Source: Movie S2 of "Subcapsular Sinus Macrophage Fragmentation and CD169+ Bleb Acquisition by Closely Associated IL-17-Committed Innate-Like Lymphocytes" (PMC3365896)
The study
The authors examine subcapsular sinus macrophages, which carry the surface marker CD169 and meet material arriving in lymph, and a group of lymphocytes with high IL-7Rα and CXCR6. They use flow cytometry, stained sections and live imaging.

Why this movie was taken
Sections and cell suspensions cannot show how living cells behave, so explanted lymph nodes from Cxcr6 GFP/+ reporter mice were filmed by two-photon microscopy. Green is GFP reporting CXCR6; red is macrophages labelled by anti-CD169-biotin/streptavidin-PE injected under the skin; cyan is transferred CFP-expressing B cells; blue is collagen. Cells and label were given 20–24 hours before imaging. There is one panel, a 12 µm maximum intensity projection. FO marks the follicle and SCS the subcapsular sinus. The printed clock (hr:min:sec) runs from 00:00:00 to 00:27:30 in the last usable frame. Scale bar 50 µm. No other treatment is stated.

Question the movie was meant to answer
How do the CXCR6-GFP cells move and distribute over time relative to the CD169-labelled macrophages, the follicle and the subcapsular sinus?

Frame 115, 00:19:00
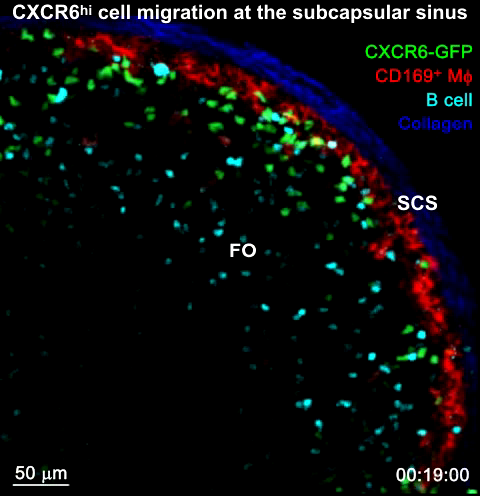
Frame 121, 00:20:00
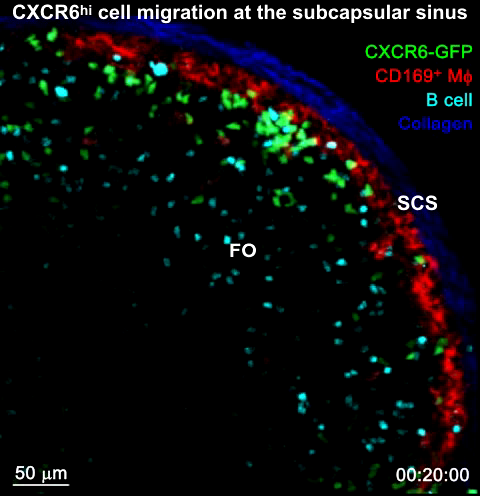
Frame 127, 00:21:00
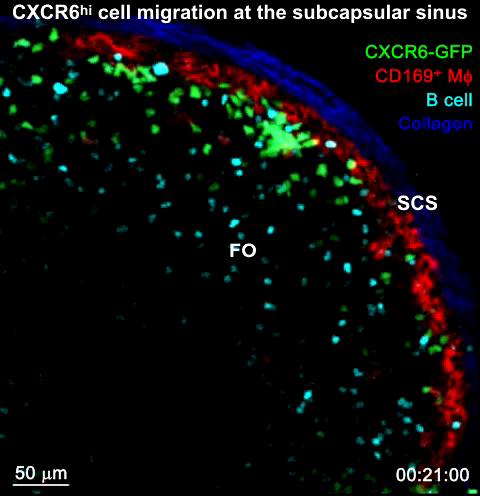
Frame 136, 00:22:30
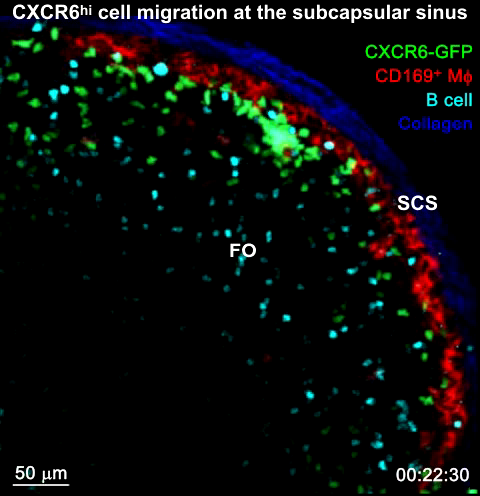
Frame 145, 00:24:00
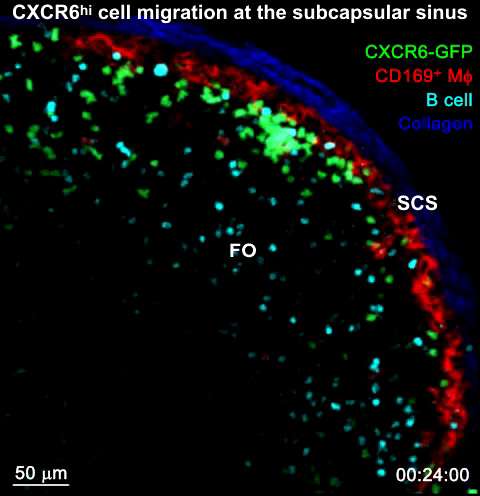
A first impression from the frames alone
GFP+ lymphocytes form a dense, minutes-long swarm at one site of the macrophage border. Seen: separate GFP+ cells at 19:00 become a lobed mass about 40 µm across by 20:00 and a star-shaped core by 21:00. The core stays in place to the end while its arms and edge cells turn over. No comparable mass forms elsewhere along the layer. Established: neutrophils swarm at damaged or infected sites through relayed attractants, including in lymph nodes. No treatment is stated that would explain such a swarm of innate-like lymphocytes. Inference: a local danger signal (dying macrophage or B cell, laser damage), antigen, or a signal relayed between lymphocytes could start and hold it. Drift in depth could reveal an existing mass, but the visible compaction and edge exchange argue for real assembly.

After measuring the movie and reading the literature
Resident lymphocytes swarm one spot beside sinus macrophages
In an explanted mouse lymph node, scattered lymphocytes suddenly stream from as far as about 100 micrometres towards one spot beside the macrophage layer (31 of 34 tracked cells moved inward) and form a lasting clump, an event the paper itself reports as swarming of unknown trigger in 4 of 10 movies.

The trigger cannot be tested here: there is no death dye, laser control, receptor block or full stack, and the whole account rests on one swarm in one movie. Within that limit, the swarm is real.

For 16 minutes CXCR6-GFP cells patrol the inner edge of the macrophage layer without a lasting preference for the later site: 9/18, 10/15 and 7/14 tracks move towards it in successive windows. At 16.5-22 minutes 31/34 do, including 9/11 that start 80-115 pixels away (roughly 75-105 µm); afterwards it is 28/45. Two comparison sites give 6/18 and 13/32. The inward turn begins before visible packing. GFP coverage then climbs from about 0.2 to 0.66 between 18.5 and 21.5 minutes and stays high, while no other sampled place exceeds 0.28. The edge exchanges within minutes; whether cells inside the core stay cannot be seen.

A mass drifting into view is unlikely. The tissue moved early, but after 10 minutes macrophages and collagen shifted by only about 0.1-0.3 pixel. GFP also rose outside the swarm, so some cells came from beyond the slab, and only full stacks would settle this. B cells respond less, if at all: 13/22 inward, against 31/34 (p = 0.007), which argues against bulk motion.

What started it is open. A CD169-positive patch at the swarm edge fades from 16.0 minutes and ends with the lowest red ratio of 37 patches. That would suit a dying macrophage. But two other patches lost almost as much without a comparable swarm, and one, about 200 µm away, began to fade in the same minute. GFP cells had also touched the swarm-site patch earlier without swarming. I therefore give this trigger little weight. Laser or explant damage, or a stimulus sensed by macrophages, remain possible. Relay between lymphocytes is an analogy with neutrophils and cytotoxic T cells.

The main point is already printed. The Discussion describes spontaneous clustering or "swarming" near macrophages, cites this movie and calls the stimuli undefined; the legend says 4 of 10 movies. Movie S1 shows none, nor do the figures viewed. The laboratory's 2016 study reports shuttling and CCL20-induced clustering, but no spontaneous focal swarm in the passages returned. What remains new is measurement of one event: about five minutes of directed inflow, its reach, and the weaker B-cell response. Confirmed, but already reported.

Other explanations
1) Pre-existing mass drifting into the 12 µm slab (about 6%). For: single slab; GFP also rose outside the swarm; depth drifted early. Against: negligible drift, steady layer signal, and 31/34 tracks converging from as far as 115 px. The full stack needed to exclude it is not available.
2) Explant or scanning-laser damage as trigger (about 35%, overlaps with macrophage damage). For: explant, repeated 870 nm scanning, bright labelled macrophages. Against: no burn or flash seen, and the paper calls it spontaneous; neither excludes it.
3) Antigen, label complex or lymph-borne stimulus sensed by macrophages (about 20%). For: labelled antibody injected 20-24 h before; the authors suggest macrophage signals could activate these cells. Against: label lies along the whole layer, one site swarms.
4) Random crowding (about 2%). Against: abrupt rise to over twice any other site and 31/34 inward. Caution: a blind scan found equal cosines at other places in earlier windows, though with only about 55 segments against about 150 here.
5) The GFP+ cells are not the IL-17-committed innate-like cells (about 15%): GFP alone does not settle identity.

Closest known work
PMC3365896 (opened), the nearest: same movie, names the swarming, 4 of 10 movies, trigger undefined; no measured inflow found there. PMC5017864 (passages opened): same lab and reporter, cells shuttle between parenchyma and sinus, and injected CCL20 clusters them near and in the sinus; no spontaneous focal swarm in the passages returned. PMC7669268 (passages opened): cytotoxic T cells swarm to tumour masses by CCL3/CCL4-CCR5 relay; different cell, target and tissue. PMC7372224 (passages opened): zebrafish neutrophil clusters triggered by necrotic contact and relayed by ATP, connexin and LTB4. Chtanova 2008 and Lämmermann 2013 seen only as citations. Left as new: only the measurements (about 5 min of directed inflow, reach about 100 µm, weaker or no B-cell response) in one event.

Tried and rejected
Patch fading as specific to the swarm: rejected, 2 other patches fell similarly, one from the same 16.0 min. Full B-cell exclusion: narrowed to a weaker or absent response (13/22). Depth drift as the cause: unlikely, given steady red and collagen positions. A second swarm at upper left: only small shifting groups, at most 0.28 of a disc. Small GFP ring in the follicle at 20 min: brief, unmeasured, not claimed. GFP bleed-through as the cause of fading: bleed would add red. Swarm in Movie S1: none. A core R/G value came back as nan from an indexing error and is unused.

